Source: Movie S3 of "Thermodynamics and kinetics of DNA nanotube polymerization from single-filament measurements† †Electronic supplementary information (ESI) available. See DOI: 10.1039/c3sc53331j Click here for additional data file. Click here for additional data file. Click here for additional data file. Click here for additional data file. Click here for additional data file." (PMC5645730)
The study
The authors use TIRF microscopy to film single DNA nanotubes, self-assembled in vitro from identical synthetic DNA tiles (no cells), at many tile concentrations and temperatures, to measure kinetic and thermodynamic parameters.

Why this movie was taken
It is the condition with no free tiles added at the start: pre-formed nanotubes (7 nM total tile) at 38.3 °C in buffer with 0.3% methylcellulose, which keeps them near the glass. Signal is Cy3. Tubes are joined from bright segments (all tiles Cy3) and dim segments (33% Cy3, 67% Cy5); these bands serve as position markers. Left: full field with clock and 10 µm scale bar; the white box marks the region enlarged at lower right, where a red line appears to be the computer trace of the tube. Upper right: a kymograph of the straightened, aligned tube (69 frames, 17 min, about 15 s apart), with offset dashed linear fits of the end positions. The closing image appears to superimpose all time points, so it is not a single moment.

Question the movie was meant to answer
How, if at all, do the length and two ends of each nanotube change over time, and how do the tubes move?

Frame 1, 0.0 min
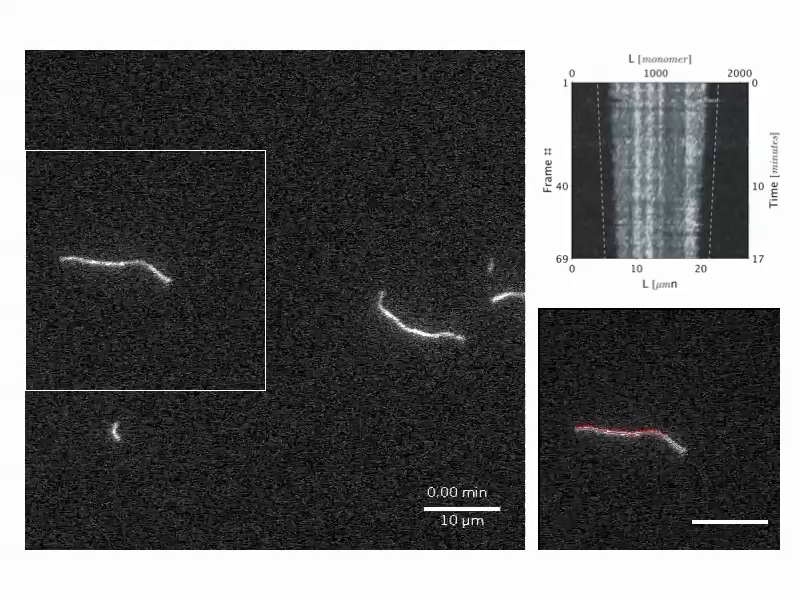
These filaments are hollow tubes built from identical synthetic DNA tiles, held to their neighbours by short complementary single-stranded ends and base stacking. Growth or shrinkage at a tube end is a balance: tiles should join at a rate set by free tile concentration, and leave at a rate that rises steeply with temperature as those bonds weaken. No nucleotide is hydrolysed, unlike in microtubules or actin. Starting without free tiles at 38.3 °C suppresses joining, so any length change should mainly report tile loss. Banding along each tube would show whether loss occurs at the ends or within the wall.

At time zero the tubes are intact polymers. The boxed tube is about 15 µm long, a second is slightly shorter, a third leaves the field, and a small piece measures only 2–3 µm. A fainter piece of about 2 µm lies just beyond the tip of the tube leaving the field, probably partly out of the evanescent field. The smooth curves of the long tubes fit semiflexible filaments bent by thermal motion and held near the glass by methylcellulose crowding. Cy3 brightness varies along them, but bands are hard to resolve here. The red trace misses the boxed tube's bent end, so it understates its length at this moment.

This frame alone cannot show change. The kymograph, already covering the whole run, previews ends converging slowly around nearly parallel internal bands.

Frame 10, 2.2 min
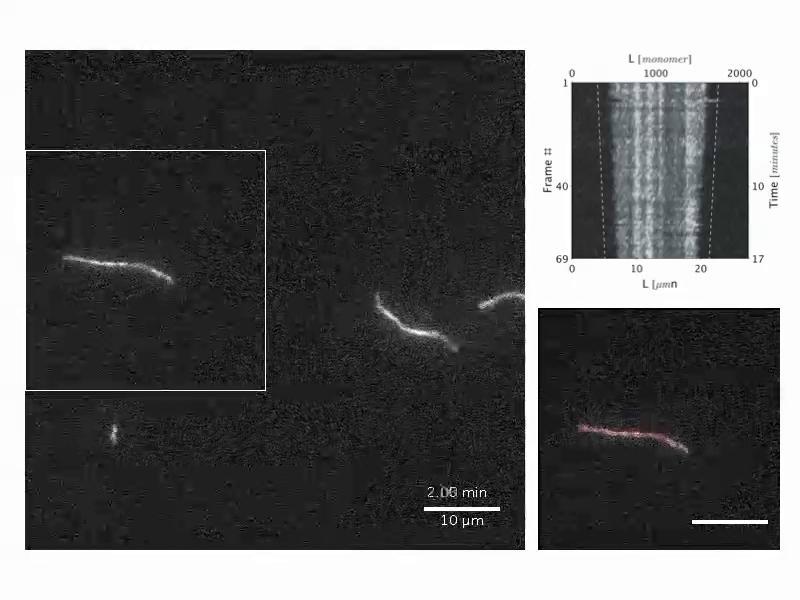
Over these two minutes by the movie's clock, thermal motion dominates while the long tubes stay intact. The faint piece beyond the tip of the tube leaving the field is already gone at 0.25 min. A 2 µm loss in 15 s is far too fast for end loss, so it probably drifted out of the evanescent field; methylcellulose does not hold every short piece at the glass. The boxed tube's angled end swings more steeply downward by about 1.25 min, then relaxes into a gentle curve. The free end of the tube leaving the field hooks sharply and opens again. Such reversible excursions fit Brownian bending of a semiflexible polymer. The remaining small piece mainly turns in place.

The boxed tube measures about 15.4 µm in the first half minute and about 15.0 µm by 2.0–2.25 min, a drop at the edge of what one pair of frames can resolve. That agrees with the kymograph, whose fitted ends converge by roughly 0.15 µm/min in total: about a dozen tile lengths per minute, or 0.3 µm by now, near the optical resolution.

The second tube's dimmer tip may have lifted from the evanescent field, so its fading is not evidence of depolymerization.

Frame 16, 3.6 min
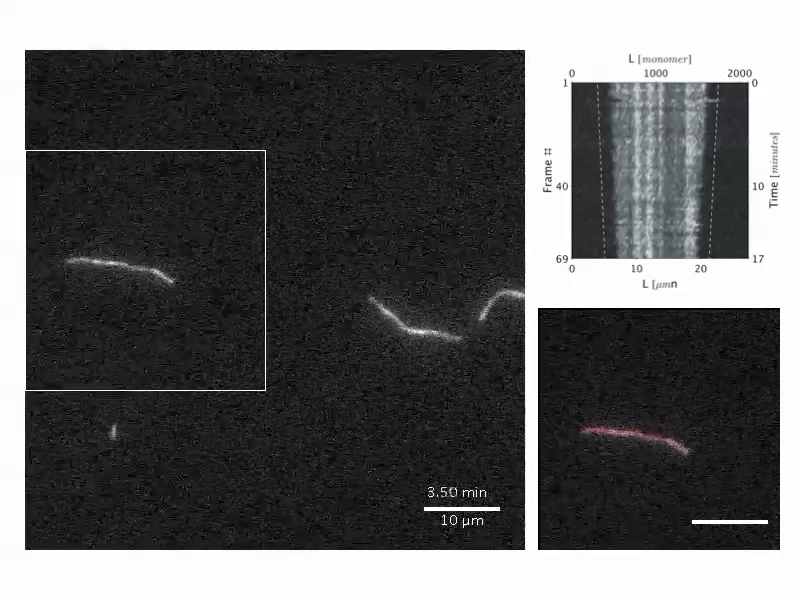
Thermal motion still reshapes the tubes faster than tile loss shortens them. The small piece, whose orientation had changed little since 2.0 min, turns by roughly 90° between clock times 3.0 and 3.25 and is back near its earlier orientation by 3.5. Rotational diffusion falls steeply with rod length, so the long tubes barely turn as a whole; mostly their ends bend. The second tube's hooked end straightens, and the free end of the tube leaving the field swings sideways after 3.0 min.

The small piece measures about 2.1–2.2 µm at 3.25–3.5 min, against 2.6 µm at the start, including when it lies turned and bright at 3.25. It therefore seems to be losing tiles at about the boxed tube's rate, although half a micrometre is little more than the optical blur. The boxed tube remains near 15 µm; expected shortening over 1.5 min is only about 0.2 µm.

The second tube's dim tip regains brightness by 2.25 min and later flickers, supporting lifting from the evanescent field rather than tile loss.

The kymograph's monomer axis is about 13 nm per unit, roughly one tile length. Tubes of similar double-crossover tiles have 6–7 tiles around the wall [PMC12120994], so each unit of length lost probably means several tiles.

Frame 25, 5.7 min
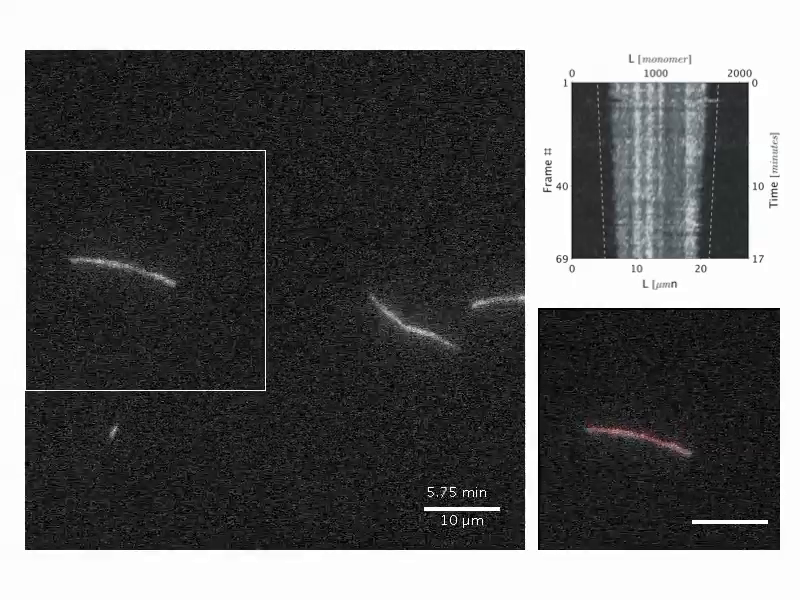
End loss is now detectable beneath the bending, most clearly in the small piece. It keeps its orientation, then tilts modestly by 5.75, and measures about 1.9 µm against 2.6 µm at the start, a steady decline of about 0.16 µm/min. Its Cy3 signal has fallen to about half, but the long tubes have dimmed by roughly a fifth as well, so bleaching or defocus explains part of that and length is the safer measure.

The boxed tube hooks its opposite end upward at 5.25 and relaxes by 5.75. The trace misses that hooked tip, so a brief shortening there would be a tracking error. Its contour is about 14.5 µm; any single pair of frames could miss the loss, but all the contours since the start together decline by about 0.2 µm/min, compatible with the kymograph's 0.15.

Between clock times 4.25 and 4.75, the tube leaving the field opens its hooked free end into a shallow arc; its tip moves outward because the contour unbends, which is no evidence of growth. The second tube swings its end from upturned at 4.25 to downturned by 5.25. Its mid-length bend weakens but stays in nearly the same place, so it may be a slow bending mode, transient surface contact or a wall defect; these frames cannot tell which.

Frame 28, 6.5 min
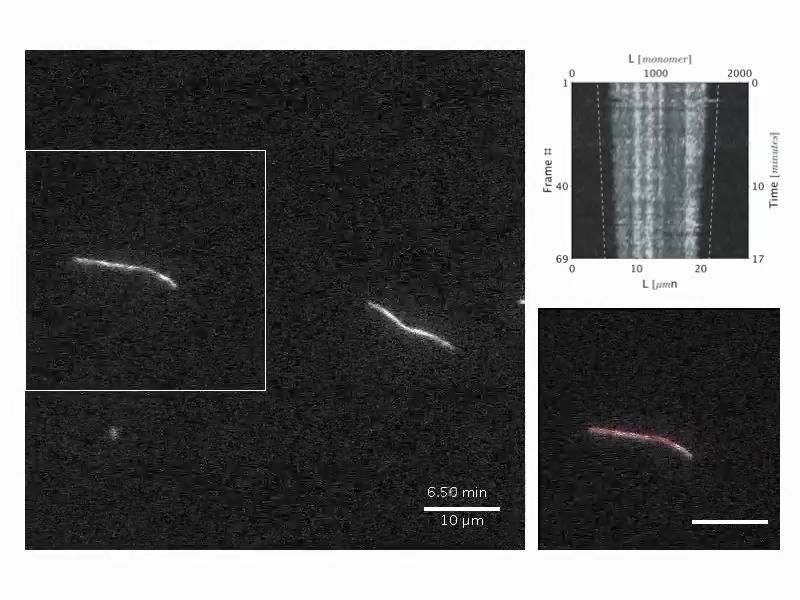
The tube leaving the field moves much faster than it could depolymerize. About 7 µm was visible at 5.75 min. Its tip swings upward at 6.0, hooks downward at 6.25, and by 6.5 only a stub remains at the edge. Losing roughly 4 µm in the last 15 s exceeds the kymograph's end-loss rate more than a hundredfold, so the tube probably slid along its own axis, the direction of least drag, helped by bending. A break outside the view cannot be excluded.

The second tube keeps its mid-length bend in the same place while its ends move, which slightly favours a surface contact or wall kink over a passing bending mode. It and the boxed tube sharpen together at 6.5, suggesting better focus rather than added tiles.

The small piece instead blurs and dims, probably tumbling or tilting off the glass. The boxed tube bends one end more steeply, but its length, about 14.5 µm, shows no resolvable loss.

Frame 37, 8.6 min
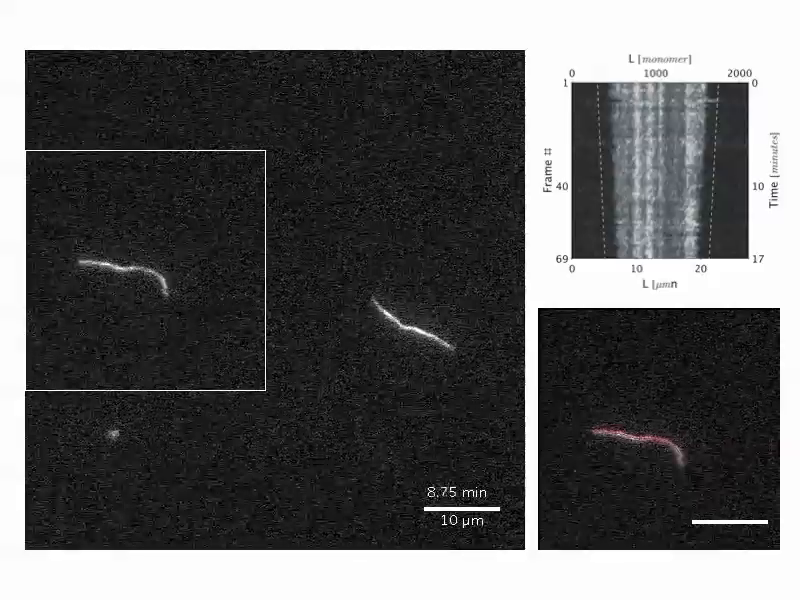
Tile loss from the ends now exceeds what thermal bending can hide. The boxed tube's contour is about 14 µm, down from about 15.4 µm at the start, where the kymograph's fits predict roughly 1.3 µm of loss by now. Only about 0.3 µm of that belongs to this interval. Its end hooks at 7.25, partly relaxes and curls nearly at right angles by 8.75, where the trace again misses the faint tip. The second tube is also shorter, about 12.5 µm against roughly 14 µm in the first minutes.

End loss should not depend on length, so the small piece should lose proportionally most. It swings broadside at 6.75, brightens by 7.0 and keeps reorienting, so it has come back into the evanescent field; the blur at 6.5 was temporary. Even then it spans only about 1.5–1.7 µm, which favours tile loss over a lasting tilt off the glass.

The second tube's mid-length bend nearly flattens at 7.75 and returns by 8.25. This weakens my earlier leaning toward a fixed wall kink or lasting contact; a slow bending mode or intermittent contact now fits better.

The departing tube is gone by 6.75 and does not reappear in these frames, so its length is unknown.

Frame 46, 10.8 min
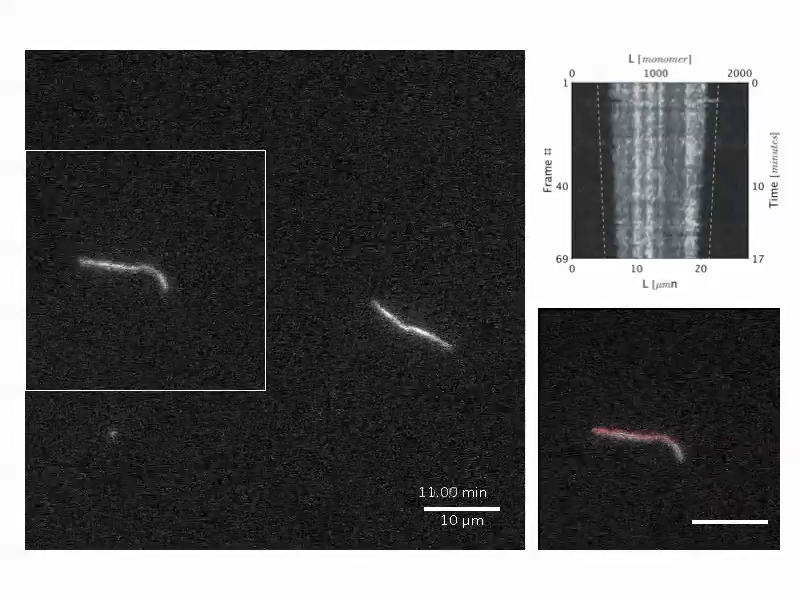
Slow tile loss continues beneath end bending. The small piece holds a fairly steady Cy3 signal until about 9.25 min, then loses roughly a third of it by 10.0–11.0 as it shrinks to 1.2–1.5 µm, close to the optical limit. It kept turning and brightening at times during the last few minutes, yet never regained its earlier length, so I favour tile loss over a lasting tilt. Bleaching alone is unlikely, because the second tube keeps the same brightness throughout. The piece hardly drifts while it turns, which suggests that it is partly held to the glass or trapped in the methylcellulose.

The boxed tube's curled end swings outward at 10.25 and curls back by 10.75, while the rest of its length stays nearly still. Its bend appears to pivot near one spot, so the straight portion is probably held by surface contact. Its contour is about 13.5 µm; the drop of roughly 0.4 µm matches the kymograph's rate but is near measurement error. The trace still stops short of the curled tip, so I measured the visible contour instead. The second tube, about 12.5 µm, keeps its mid-length bend and shows no breakage.

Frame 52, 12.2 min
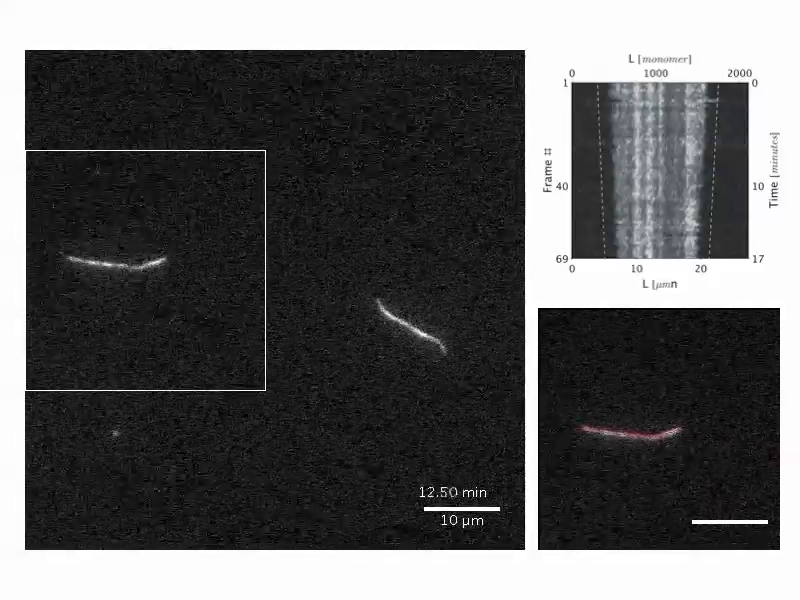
Thermal bending and sliding still outpace tile loss. The boxed tube's curled end uncurls between clock times 11.25 and 11.5, passes through a shallow S shape, and is bent the opposite way by 12.0. Curvature that reverses within a minute fits Brownian bending rather than a permanent curl in the tile lattice. As that end unbends, the opposite tip moves about 2.5 µm outward by 11.75, then partly returns. The whole tube therefore probably slides back and forth along its axis, and I no longer think its straight portion was firmly held by surface contact.

Straightened, the boxed tube matches its trace and measures about 13.4 µm. The expected 0.2 µm loss during this interval is unresolvable, but the total since the start remains consistent with the kymograph. The second tube looks slightly shorter as its lower end hooks and dims at 12.5, which could be tip lifting rather than tile loss. The small piece stays a faint spot about 1 µm across, without recovering length or brightness. That further supports tile loss, though its size now approaches the optical limit.

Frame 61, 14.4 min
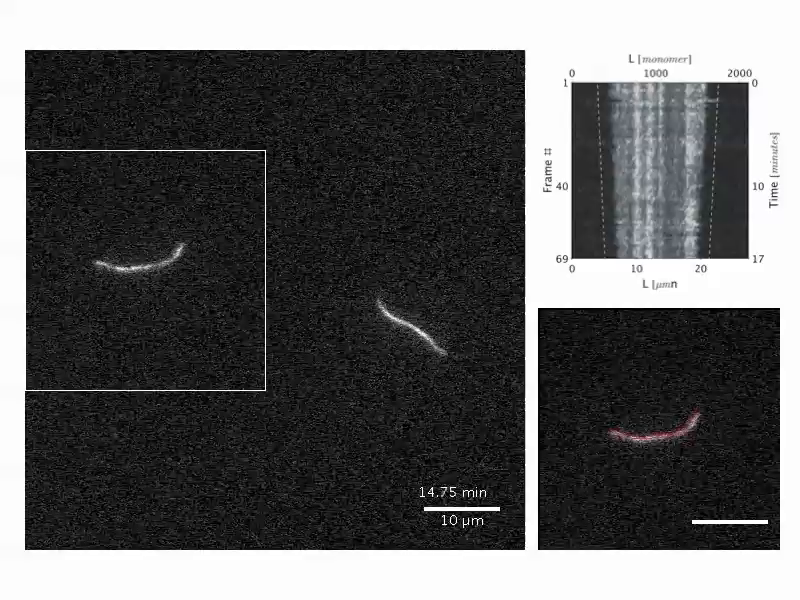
The small piece has probably now come apart completely. It fades through a diffuse smudge by 13.75 min on the clock, is barely detectable at 14.25 and is lost in background by 14.75. At the boxed tube's rate, about 0.15 µm/min from both ends together, a tube would lose 2.2 µm by now, close to this piece's initial 2–3 µm. That match favours tile loss at a length-independent rate. Its final blurring could instead mean that a remnant left the evanescent field.

The boxed tube slides along its axis, with both ends shifting together: about 1.5 µm one way by 13.25, back by 13.75, then nearly 4 µm forward at its trailing end by 14.75. This reversal supports diffusion along the axis and free movement over the glass. Its leading end bends up, and its contour is about 12.7–13 µm, consistent with continuing end loss.

The second tube's hooked tip straightens and brightens by 13.25, yet its contour remains near 11.7 µm, so tip lifting alone does not explain its shortening since 10.8 min.

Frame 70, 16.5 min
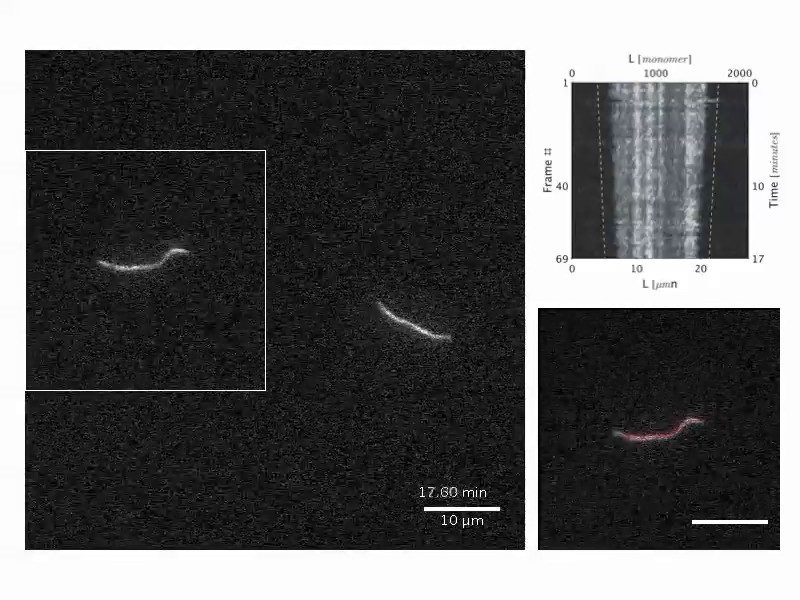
The tubes reach the last time point by losing tiles slowly from their ends while thermal motion keeps moving and bending them. The boxed tube slides about 3 µm toward its upturned end by clock time 15.25, with both ends shifting together, and returns by 16.25. This second reversal strengthens the case for diffusion along its axis. Its leading end straightens, then folds over at 17.0, so that bend was also reversible.

The boxed tube's contour is now about 12.5 µm against about 15 µm at the start, matching the kymograph's total of roughly 2.5 µm. The fitted ends retreat by similar amounts, while the internal bands stay nearly parallel; loss therefore occurs at both ends rather than within the wall. Each end loses about one tile layer every 10 s. The second tube, near 11 µm, appears to be shortening too. The small piece does not reappear, which favours complete disassembly over temporary lifting, though departure into solution remains possible.

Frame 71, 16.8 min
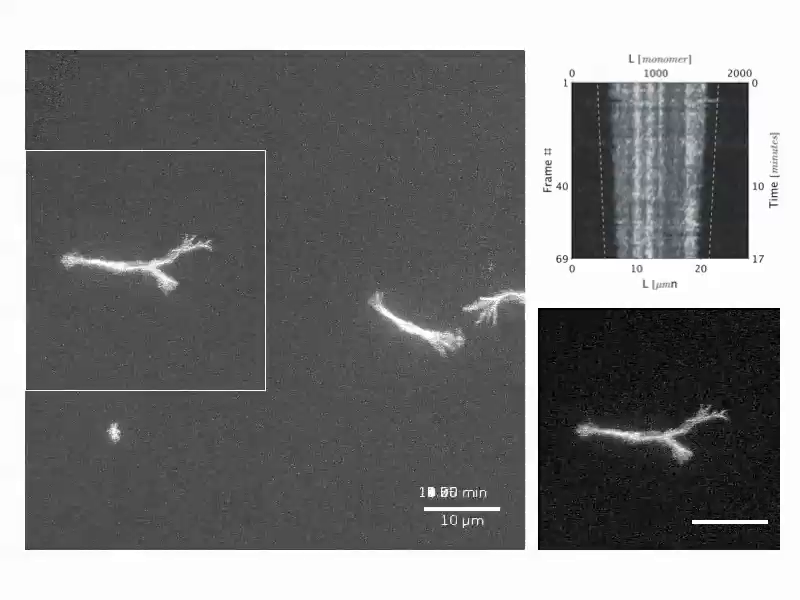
The tubes have not branched, and the small piece and departed tube have not returned: this image overlays all time points, as the clock's superimposed digits confirm, so it records where the tubes have been. The long tubes keep to narrow tracks at mid-length while their ends fan out, because a free end can bend more than a middle flanked by polymer on both sides. The boxed tube's track spans about 20 µm, more than its initial 15 µm length, and forks where its leading end took different paths. Back-and-forth sliding with little sideways drift resembles reptation, so methylcellulose probably guides it. That narrows my earlier "free movement over the glass" to movement along the axis.

The small piece's patch is only about 2 by 3 µm, so it mostly turned in place, trapped or weakly held, before disappearing. The overlay keeps each tube's farthest reach and so cannot show shortening; the kymograph remains the evidence for slow loss at both ends.

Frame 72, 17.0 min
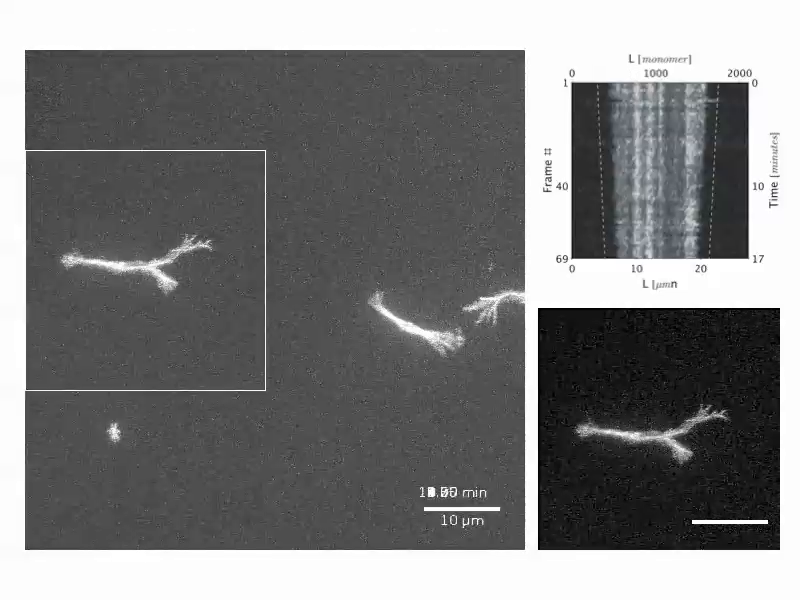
The tubes show no new behaviour over this interval: the overlay of all time points is unchanged, with the same tracks and the same superimposed clock digits, so it adds no further time to the experiment.

The whole run therefore supports slow net tile loss from both ends of the boxed tube. The kymograph's fitted ends move inward by about 1.1 and 1.4 µm over 17 min, a difference too small to show that one end is faster. Its internal bands keep their spacing, which argues against substantial loss from within the wall. With no free tiles at the start, and at most 7 nM available if every tube dissolved, rejoining should be rare. The net rate is then probably close to the true rate of tile departure at 38.3 °C, though slightly below it if a few released tiles rebind. The small piece's complete disassembly remains likely rather than proven.

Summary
These nanotubes are hollow polymers of identical DNA tiles, held together by short complementary ends and base stacking, with no fuel consumed. Tube length depends on tile joining versus tile departure. With no free tiles added, 38.3 °C favours departure. Shortening runs steadily from the start: over 17 min the boxed tube falls from about 15.4 to 12.6 µm (0.16 µm/min, roughly 190 tile lengths by the kymograph's fits), and the second tube falls from about 14 to 11 µm (0.18 µm/min). Bending hides this between single frames early on, but it emerges when all the contours are taken together. A small piece shrinks from 2.6 to 1.9 µm by about 6 min at a similar rate, becomes a spot of about 1 µm by 12 min and is lost in background by 14.75 min, probably by complete disassembly. A fainter piece vanished within the first 15 s and one tube left the field between 6 and 6.75 min; both went far too fast for end loss, so they probably moved away. Meanwhile the boxed tube slid along its axis, mainly after 11 min, with an excursion of about 7 µm between 13.75 and 15.25 min. The final overlay shows its accumulated track, with ends fanning out around a narrower middle.

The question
The movie answers clearly for the two long tubes, partly for the others. The kymograph shows both ends of the boxed tube retreating at similar, nearly steady rates (about 1.1 and 1.4 µm over the run) while internal bands keep their spacing, so loss is from the ends. The second tube has no published kymograph, but its own bands stay in place while both its ends draw in. Which end of the boxed tube looks faster depends on how the bands are aligned, so no difference between ends is established. The departing tube's length is unknown. The small piece could have left the evanescent field at the very end, as the faint piece probably did, but its gradual shrinkage beforehand favours disassembly. In the companion movie at the same temperature with 400 nM tiles, the analysed tube lengthens at both ends instead, so the shrinkage here fits the lack of free tiles rather than heat or illumination alone. Tubes move by bending and lengthwise sliding.

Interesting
The small piece turned by up to 90° within 15 s yet stayed within a patch of about 2 by 3 µm while the longer boxed tube slid. A shorter rod should diffuse faster, and in the companion movie at 36.7 °C short tubes in methylcellulose drift several µm within minutes, so this piece was probably held at one point on the glass or trapped in methylcellulose. I am moderately sure. Varying surface passivation and polymer concentration, then tracking short tubes, would separate these.

The boxed tube moved along its axis with little sideways drift, which suggests reptation through methylcellulose. I am fairly sure of the motion, less of the cause. Measuring lengthwise and sideways diffusion against tube length and methylcellulose concentration would test this, as would checking whether confinement changes the end-loss rate.

The second tube's mid-length bend persisted or recurred through about 11 min, then gave way to a smoother S shape by 14.75 min. On average it sits in the dimmer stretch between the tube's two brightest bands, near the edge of one of them. That fits a flexible joint between segments, but the tube did not slide, so a fixed contact with the glass would look the same, and a slow bending mode is also possible. I am unsure. Imaging Cy3 and Cy5 together on a tube that slides would show whether the bend moves with the bands.

